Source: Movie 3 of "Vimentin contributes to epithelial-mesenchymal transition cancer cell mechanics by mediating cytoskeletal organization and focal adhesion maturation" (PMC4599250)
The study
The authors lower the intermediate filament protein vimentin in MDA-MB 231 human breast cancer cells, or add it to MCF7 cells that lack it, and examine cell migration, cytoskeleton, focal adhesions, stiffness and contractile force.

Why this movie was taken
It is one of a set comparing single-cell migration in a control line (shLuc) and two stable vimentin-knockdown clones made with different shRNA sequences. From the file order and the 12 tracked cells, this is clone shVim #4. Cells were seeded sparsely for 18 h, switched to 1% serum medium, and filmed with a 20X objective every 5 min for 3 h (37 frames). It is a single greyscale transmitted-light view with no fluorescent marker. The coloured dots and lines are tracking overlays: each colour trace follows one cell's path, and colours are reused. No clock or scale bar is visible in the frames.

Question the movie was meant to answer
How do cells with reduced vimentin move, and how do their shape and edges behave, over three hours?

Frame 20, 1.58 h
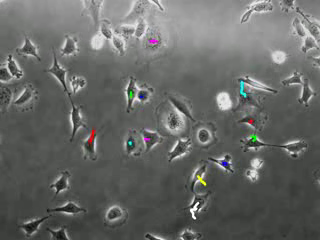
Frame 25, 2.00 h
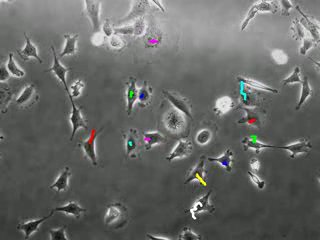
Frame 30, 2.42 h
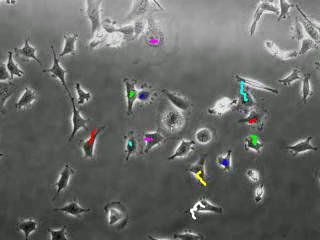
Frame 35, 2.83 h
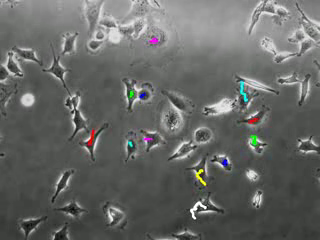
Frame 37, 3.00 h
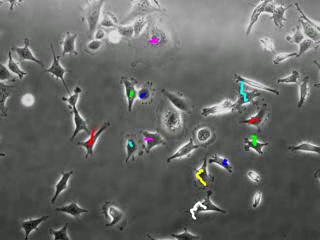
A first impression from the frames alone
Two touching cells contract into one mass that later respreads as a single elongated body. Seen: at 1.33 h there is a bright knobbly cell and a separate slender spindle. At 1.42 h the spindle's body is gone, leaving a faint thread, and the bright mass is two-lobed. By 1.58 h it is one smooth, larger ball. It grows feet from 1.75 h and by 3.00 h is one long body with arms at opposite ends. I see no two cells emerge, and this runs opposite to cytokinesis. Inference: cell fusion, engulfment of one cell by the other (cell-in-cell), rejoining of sisters still linked by a bridge, or two cells stacked and hidden by the bright halo. From other work, entosis is usually promoted by cadherin contacts, which are weak in MDA-MB-231 cells, so clear cell-in-cell here would be unexpected. Altered cortex mechanics after vimentin loss could favour it, but that is a guess. Stacking is the simplest alternative.

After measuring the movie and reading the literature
Two touching cells clump, then respread together unresolved
In one event, a stretched cancer cell suddenly loses its shape beside its neighbour and the pair then looks like one bright lump that slowly spreads again; it is most likely two cells pressed together, but the movie cannot show whether they stayed separate.

The tests that would decide between two apposed cells and one merged cell (nuclear and membrane labels, z-stacks, a longer film) cannot be run on this movie. My stand-in, counting dark interior spots, failed its control: pairs known to be two cells did not show two spots. What follows is therefore a best reading of one event.

The event is real. In frames 1-17 two cells are plainly separate: a knobbly bright cell and a neighbour that becomes a taut spindle touching it. Between frames 17 and 18 the spindle body vanishes, leaving a thread, and the first cell gains a second lobe on that side. Neighbouring cells do not change, so this is not a splice. No loose cell appears in the eight full frames checked.

Evidence for two apposed cells: area in frames 18-23 is 204-253 px, against 171-184 px for the left cell before and 165-203 px for divided pairs in shVim #3. Aspect is 1.3-1.6, against 1.02-1.17 for single balls. The left cell's dark spot stays put as the lobe arrives, and the long axis then turns about 160 degrees. At the end a ring-bounded dark zone lies beside a distinct bright band.

Evidence against: the pair never separates in 20 of 20 frames; aspect falls to 1.12-1.16 in frames 24-26, like a single cell; single cells caught rounding up reach 189 px, so the excess at frame 19 is small; summed halo brightness falls across the collapse; and 23-40% of pixels are near saturation in frames 18-30.

I put about 0.7 on an ordinary sequence: a stretched cell loses anchorage, recoils onto its neighbour, and the doublet turns and respreads together. Loss of adhesion, two nuclei and any role for vimentin are untested. The parts are known: de-adhering cells round and leave retraction fibres, and MDA-MB-231 doublets stick and rotate. Fusion or engulfment together get about 0.12, with no positive evidence; comparable claims in print used two labels.

In sampled sheets and crops of four other movies I found no similar merger (0 of 4, not exhaustive). One shLuc pair that only touched tip to tip ends as two cells, a weak control. One event cannot be linked to vimentin. The paper's text passages, Figs 1, 2 and 5 and supplement do not mention it.

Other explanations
Spindle cell flattened into the grey lamella or left unseen, left cell alone rounded: about 0.1. For: faint textured material at (240-262,103-118); area jump at f19 is small; halo sum falls. Against: lobe gained in the same frame; no floating cell in 8 checked frames.
Engulfment / entosis: about 0.07. For: rounded cells pressed together; mitosis can drive entosis in attached cells. Against: no vacuole or crescent seen, though saturation would hide one; lobes at the outline in f18-23; no visible E-cadherin band in MDA-MB 231 (Fig. 1B).
Fusion: about 0.05. For: one joint object for 20 of 20 frames. Against: lobes and two-part end texture; no positive evidence.
Mitotic rounding of the left cell: about 0.05. For: rounding then two-part end. Against: no single round-ball stage; aspect 1.3-1.6 at once.
Unassigned: about 0.03.
Sisters still joined by a bridge: a sub-version of the best explanation, not separable. For: the right cell is a small bright ball at f1, spread by f4-6. Against: no division filmed, no bridge resolved.
Splice or drift: not seen; neighbouring cells are unchanged across f17-18.

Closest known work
Nearest: PMC8491951 (opened, passages): MDA-MB-231 doublets on 2D, from division or chance meeting, stay together and rotate. Same: cell line, touching pair that turns. Differs: no collapse into a bright mass in the passages read. What is left as new: only a single sudden collapse of one partner onto the other, unresolved.
PMC10165398 (opened, passages): interphase cells that partly lose adhesion round up, leave retraction fibres, can respread. Differs: enzymatic detachment, single cells.
PMC5505699 (opened, passages): mitosis-driven entosis in attached epithelial cells; relevant only if engulfment.
PMC3409234 (opened, passages): engulfment by LIP-expressing MDA-MB-468, shown with two dyes.
PMC8198754, PMC6406489 (abstracts only): fusion of MDA-MB-231 with MSC by two fluorophores; <0.5% of tumour cells in vivo (PMC6406489).
PMC6744490 (abstract only): vimentin and mitotic cortex; no merging in the abstract.

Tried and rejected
Counting interior dark spots as nuclei: failed its control, since known pairs in shVim #3 did not give two. Summed halo brightness as amount of cell: falls across the collapse and is saturated, so not usable. Area as a count of cells: only partly useful, since single cells rounding up reach 189 px. A check returned no output; repeated as a check. Top-left reference ball dropped because it joined neighbours at threshold. Reading the forked end at f34-37 as two cell tips: undecided, as halo on both sides of one foot gives the same fork.

